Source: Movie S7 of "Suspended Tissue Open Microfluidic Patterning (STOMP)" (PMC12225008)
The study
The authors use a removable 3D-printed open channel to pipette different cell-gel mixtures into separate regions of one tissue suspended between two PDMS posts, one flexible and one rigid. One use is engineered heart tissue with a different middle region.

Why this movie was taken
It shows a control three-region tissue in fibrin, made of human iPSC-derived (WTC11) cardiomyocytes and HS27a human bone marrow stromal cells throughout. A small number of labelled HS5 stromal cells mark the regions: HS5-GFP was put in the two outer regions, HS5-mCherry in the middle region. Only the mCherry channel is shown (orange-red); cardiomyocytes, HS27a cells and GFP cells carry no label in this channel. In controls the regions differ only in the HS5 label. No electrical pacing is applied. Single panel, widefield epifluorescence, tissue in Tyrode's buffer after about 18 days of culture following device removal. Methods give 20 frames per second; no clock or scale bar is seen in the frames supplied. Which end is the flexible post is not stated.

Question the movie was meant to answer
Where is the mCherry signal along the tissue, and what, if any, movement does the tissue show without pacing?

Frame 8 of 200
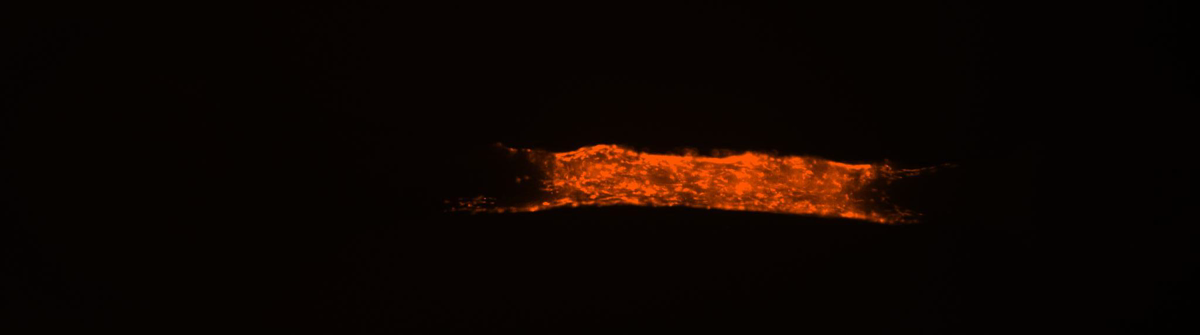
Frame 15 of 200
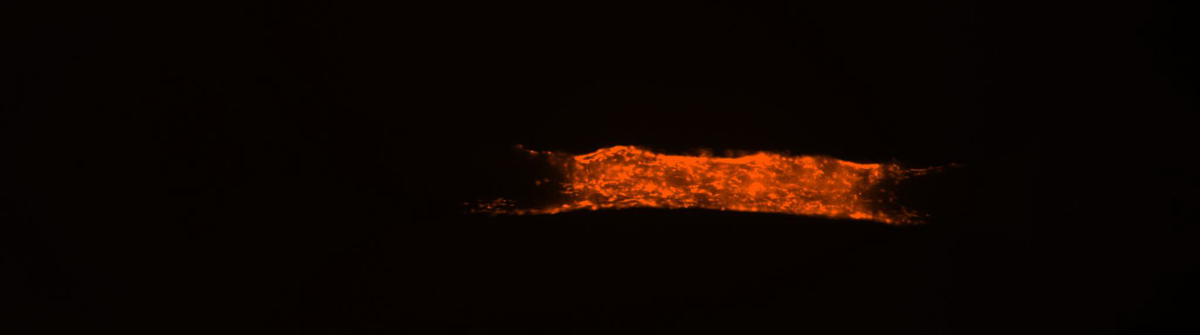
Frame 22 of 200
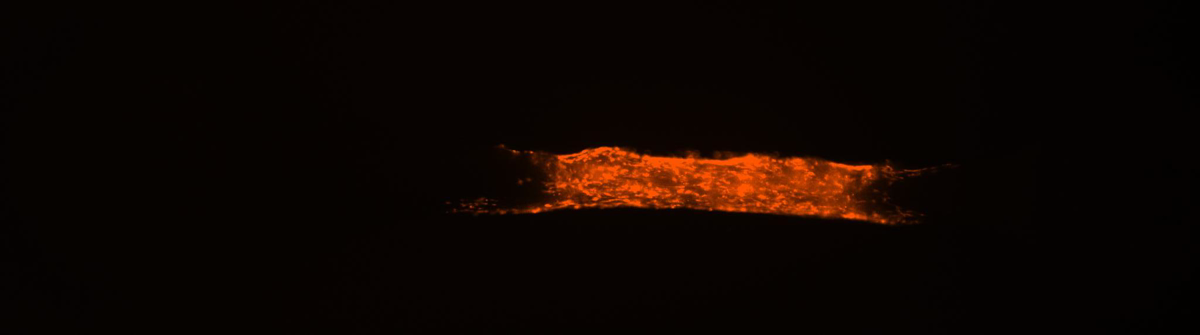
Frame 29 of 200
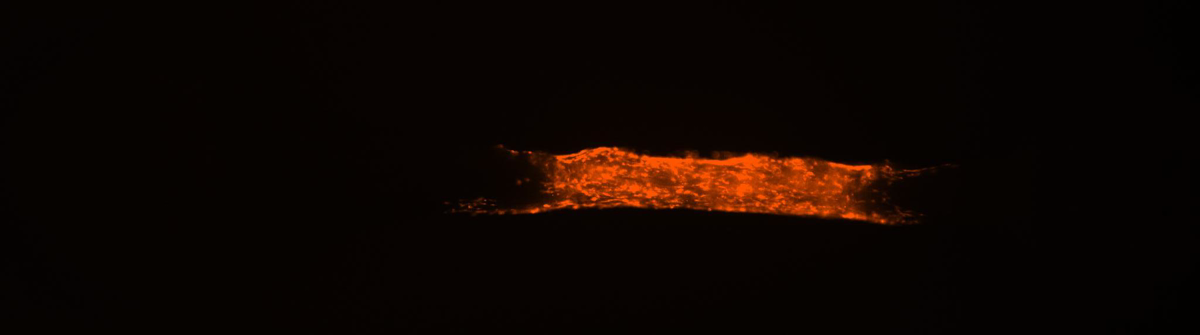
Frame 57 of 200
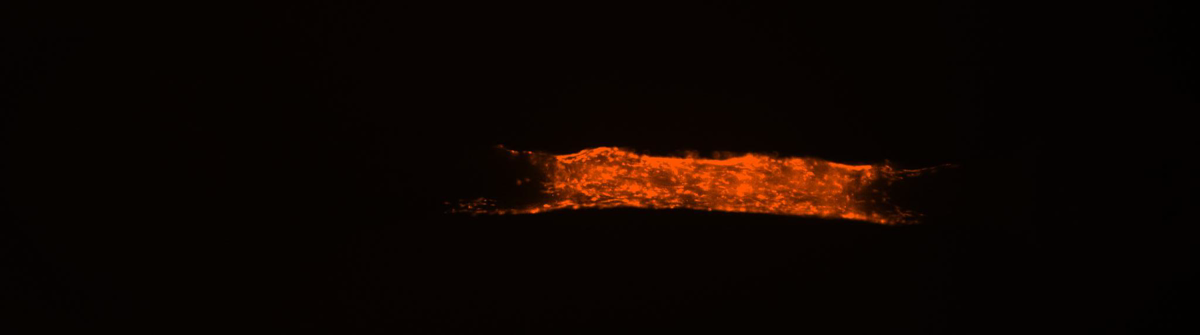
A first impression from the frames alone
A sideways bow precedes every main twitch by 0.2-0.35 s, as if one end is activated separately. Seen: before each of the seven lengthwise twitches, the marker cells move together toward the humped margin (e.g. frames 8, 91, 120, 154). This appears as upward steps in the kymograph before each dark interval. The border zone shortens slightly during the bow while the labelled band does not. Known: ordinary cardiac conduction crosses a millimetre-scale tissue in tens of milliseconds, so 0.3 s is too long for simple spread. Inference: muscle near or beyond this border fires first and excites the rest through a high-resistance link, or it has its own pacemaker. The background says control regions differ only in the HS5 label, so two mechanically separable activation steps are unexpected. A non-electrical cause, such as asymmetric slack or post twisting early in one contraction, is still possible.

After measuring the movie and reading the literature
One end of lab-grown heart strip beats separately
In one lab-grown strip of human heart muscle, the part next to the flexible post contracted at its own moment in all 14 beats filmed, about a fifth to a quarter of a second before the rest in 11 beats and up to half a second after it in 3, so the two parts seem only weakly linked.

A heart-muscle strip on two posts should twitch as one piece. This one, in 14 of 14 filmed beats, does not. That is one tissue and motion only: no voltage, calcium, pacing or staining test could be run, so the cause is inferred.

In Movie S7 all seven beats have two steps. The tissue first bows sideways by 2-3 px, then shortens by about 11 px. The bow leads by 0.15-0.26 s (0.16-0.27 s at other thresholds). During it the mCherry band is carried about 1 px left without shortening, so the pull comes from beyond its left edge. That side is the flexible post, since it moves about 20 px per beat and the right end barely moves.

Movie S6 films the same tissue in the GFP channel at another time and makes that arm visible. It shortens separately in 7 of 7 beats, but the order changes: last in beats 1-3, first in beats 4-7. Two separate stretches of the arm and the bow give the same order in all seven beats at two thresholds. In the clearest case, beat 2, the arm is stretched by the main twitch, then shortens when the rest has relaxed and tugs the post again by 2 px. A kink within a single contraction, or a fixed one-way delay, does not explain this.

Which way the wave runs is mixed evidence. The three left-last beats start at the right. Of eleven left-first beats only six spread left to right; in four the right side still leads and one is near zero. That suggests more than one firing site, not a left arm that always drives. The parts look coupled in S7 (interval r=0.96, n=6) but not demonstrably in S6 (r=0.43, p=0.39).

In S7 the timing jumps by 3-4 frames near x=500-560, then changes little over 2.5 mm. This lies close to the left patterned border (x=552), but the right border shows no step. Pour line, neck shape or cell density remain open.

The passages and Fig 3 that I checked report none of this. The paper calls the tissues effective syncytia because they follow 1.5 Hz, yet that was field stimulation, which can excite both parts at once. The nearest work, PMC13710728, finds barriers and foci at heart-strip necks under drugs or injury, with stable controls. What is left as new is order reversal in an undrugged patterned control. Calcium or voltage mapping with point pacing from each end would decide the cause.

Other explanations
1. Purely mechanical bow (slack, post twist, asymmetric pull within one contraction), 5%. For: sideways movement, asymmetric neck, bow amplitude varies. Against: order reverses in 3/7 S6 beats, and the arm shortens after the main part has relaxed in beat 2.

2. One fixed pacemaker in the flexible-post arm plus a conduction delay, under 5% for all 14 beats. For: steady lead in S7 beats 1-6 and correlated intervals. Against: 3 left-last beats; right-to-left spread in S7 beat 7.

3. Two oscillators with no coupling at all, 15%. For: S6 lag drifts widely and interval correlation there is weak. Against: one left event per main beat in 14/14 and tight S7 leads. Similar natural rates over 10 s could mimic this.

4. Coupling by stretch rather than current, 10-15%. For: each part stretches the other. Against: nothing direct; motion cannot separate them.

5. Uniformly slow conduction, under 5%. Against: in S7 a 3-4 frame step within about 0.5 mm, then about 1.5 frames over the next 2.5 mm.

6. Camera, focus or splice artefact, under 2%. Against: no duplicate frames in S7; present in both recordings and in every beat.

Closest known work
Nearest: PMC13710728 (opened at passages; voltage/Ca mapping of post-anchored human heart tissues). Same: head-neck zones act as foci and barriers; waves from opposite heads collide. Differs: long-QT-like drug/ion conditions or cryoinjury; control tissues were stable, CV about 39 cm/s; no patterned regions.
PMC12477673 (opened at passages): mini heart tissues on rabbit heart couple intermittently, with drifting delay. Same weak coupling, but graft to host.
PMC9541716 (opened at passages): murine monolayers start at edges and the origin switches often; no strip or compartments.
PMC3123623 (opened at passages): myocytes joined through fibroblasts conduct slowly and can lose synchrony; single-cell scale.
PMC11888419 (opened by keyword only, nothing relevant returned).
PMC6864514 and PMC517946 seen as abstracts only. The Biowire fibrosis paper was not found.
Left as new: beat-to-beat order reversal between two parts of one undrugged, patterned CONTROL strip whose regions should be alike.

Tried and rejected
- 'The bow always comes first': rejected, 3 of 14 beats have it last.
- Order predicts direction of spread: only 6 of 11 left-first beats; claim withdrawn as a general rule.
- Lead depends on preceding interval: shortest interval (1.2 s) has the longest lead, but S7 beat 7 breaks it; not claimed.
- S7 shortening gauge x=480-530 at 50% gives leads of 0.07 and 0.09 s for beats 4 and 5, since the main twitch enters that gauge; at 30% it gives 0.19-0.23 s in all 7.
- S6 beat 4 onset at 15%: 96.5 by shortening, 100.7 by bow; at 30-50% the lead is only 0.11-0.18 s.
- The raw rest trace of the left arm drifts (s.d. 0.30 px), hence the detrended figure.
- A small bow near S7 frame 143 (about 0.35 px): seen once, not claimed.
- Conduction speed: not claimed; strain onset in linked segments is not an activation map and 20 fps limits single beats.
- Coupling in S6: not shown (r=0.43, p=0.39).

